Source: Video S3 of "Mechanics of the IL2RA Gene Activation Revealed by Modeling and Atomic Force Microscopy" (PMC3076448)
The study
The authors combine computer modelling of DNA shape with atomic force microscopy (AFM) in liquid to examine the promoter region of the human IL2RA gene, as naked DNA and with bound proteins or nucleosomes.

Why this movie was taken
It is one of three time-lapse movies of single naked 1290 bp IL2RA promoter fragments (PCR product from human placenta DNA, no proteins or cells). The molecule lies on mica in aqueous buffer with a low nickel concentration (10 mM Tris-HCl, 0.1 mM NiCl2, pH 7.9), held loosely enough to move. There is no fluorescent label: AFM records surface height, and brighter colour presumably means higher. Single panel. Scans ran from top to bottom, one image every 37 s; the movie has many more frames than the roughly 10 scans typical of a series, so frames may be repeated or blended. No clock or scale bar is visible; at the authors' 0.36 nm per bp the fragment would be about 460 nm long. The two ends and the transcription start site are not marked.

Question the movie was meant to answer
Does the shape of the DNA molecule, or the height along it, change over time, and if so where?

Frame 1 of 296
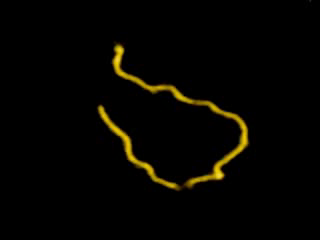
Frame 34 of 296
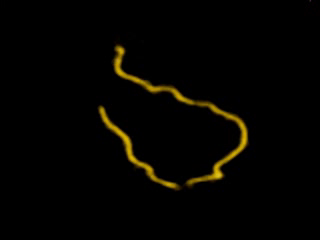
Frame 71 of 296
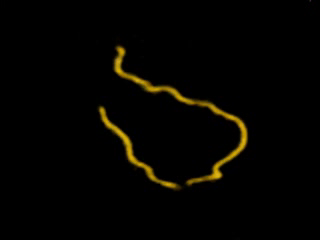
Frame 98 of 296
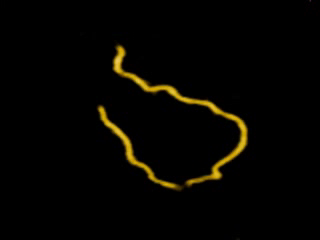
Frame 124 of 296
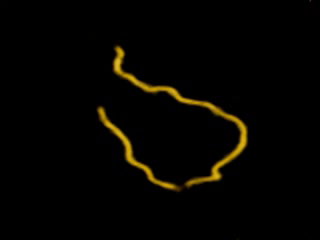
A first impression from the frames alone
A low-height stretch of about 40–50 bp stays at one site, and its faint link disappears and returns. All seven scans show the DNA dropping to a small fraction of its usual signal over roughly 15–17 nm. The faint link falls to background near frame 50 and is back to about a sixth of typical signal by frame 296. The flanks stay aligned and do not drift apart, which argues against an unpinned break. A low or mobile continuous segment, or local strand separation, would fit; very low salt is known to favour melting. Poor tracing by the tip is a serious alternative.

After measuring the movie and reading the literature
DNA height dip at the gene's start site
In all 7 distinct images of one DNA molecule a short, very low stretch sits near the gene's start site; the authors already plotted this dip and read it as the strands opening, but nothing in the movie separates opening from DNA that is loosely held or damaged there and traced badly by the probe.

No test that could settle the mechanism is possible here: there are no retrace, raw heights, rotated scans or single-strand probes. What can be settled is the observation and its novelty.

Seen: one naked IL2RA promoter molecule has a low stretch in 7 of 7 independent images, 400-417 bp from the 3' end and about 36-48 bp wide. It keeps 12-20% of the median signal in six images and 2% in one; no other interior point falls below 45%. The flanks stay aligned, which excludes free drift but not ends pinned to mica.

The vanishing and returning link is 1 of 7 images. It means 'below the display floor', because nearly all background pixels are zero after thresholding. That image is the dimmest, but dimness does not predict gap depth in the other six, so neither a real change nor a display effect is shown.

The dip is already in print. Figure S7 shows this molecule, plots a minimum of about 0.16 nm near -25 and marks the start site on the gap; the text takes it as base-pair opening. My position differs by 29-46 bp, which I put down to contour error without testing it.

Is it opening? The other two molecules disagree. In Video S1 the start-site region falls below half of median in 2 of 4 images, at about -28 and -22, and ranks among the lowest 3-8% of windows. In Video S2 it does so in 1 of 6 and ranks high. Deep dips also occur at many other sites in both. The authors' stability curve has its minimum upstream and rises at the start site, and a linear fragment has free ends. Signal also falls as this molecule turns toward the inferred fast-scan direction, but by a quarter at most, and that trend is weak in S1. So orientation cannot make this dip alone.

I put loose attachment with poor tracing at about 50%, strand opening at 30%, pinned damage at 12% and fixed artefact at 5%. Nearest opened work beyond the source is PMC9869567, with resolved low bubbles in treated DNA in vacuum, and PMC7887228, with defects in supercoiled circles. What is left as new is a scan-by-scan record of one molecule. All main and supplementary figures were opened. Interest is low: sound observation, already reported, cause untested.

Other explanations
1. Strand separation at the promoter (the authors' reading), about 30%; raised after a check. For: fixed site in 7 of 7 images; authors' minimum is about -25, on the TATA box; Video S1 dips at 449 and 443 bp from the 3' end, i.e. about -28 and -22, in two consecutive key images, a region in the lowest 3-8% of its windows; 0.16 nm is compatible with the 0.1-0.2 nm single strands in PMC9869567, though that was treated DNA in vacuum. Very low salt favours melting (established knowledge). Against: Video S2 shows no persistent dip there (1 of 6 images); the authors' stability curve is lowest upstream of the start site and rises at it; a linear fragment has free ends, so twist must come from the surface (the authors invoke this); no separate strands resolved; no biochemical test.
2. Break, nick or damage held in place by the mica, about 12%. For: link below the floor in 1 of 7; seen in one molecule only at this persistence. Against: a faint link in 6 of 7; aligned flanks, although pinned ends would also stay aligned.
3. Display or scan-line artefact fixed in the image, about 5%. For: the image position hardly moves. Against: the gap is visible in the grey, unmasked images of S7.
Remaining about 3%: other causes.

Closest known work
Nearest: PMC3076448 (source, opened): same molecule, same dip, read as base-pair opening. Left as new: only the scan-by-scan depth (7 of 7 images) and the unproven near-loss in 1 of 7. PMC9869567 (opened, passages): melting bubbles seen by AFM as reduced height (0.1-0.2 against 0.4 nm), 1-8 nm sectors; differs in vacuum imaging, copper complexes, resolved strands. PMC7887228 (opened, passages): AFM defects/discontinuities in negatively supercoiled minicircles in liquid; differs in closed circles, with none in relaxed ones. PMC12478299 (opened, passages): loose binding of DNA at about 1 mM Ni; bears on the tracing explanation only.

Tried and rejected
Orientation alone: insufficient (3-24% loss elsewhere). Frame blending: rejected as the cause (dip in 7 of 7 keys). Overall dimness as the cause of the lost link: not supported beyond that one image. Site-specific repetition in S1/S2: mixed (S1 for, S2 against). Limits: S1/S2 paths use hand-placed waypoints, key frames there were taken at regular spacing rather than proven (S1 ~48 frames, S2 ~49), and S1 frame 144 crosses itself. Windows overlap, so the 3-8% is a rank, not a p value.

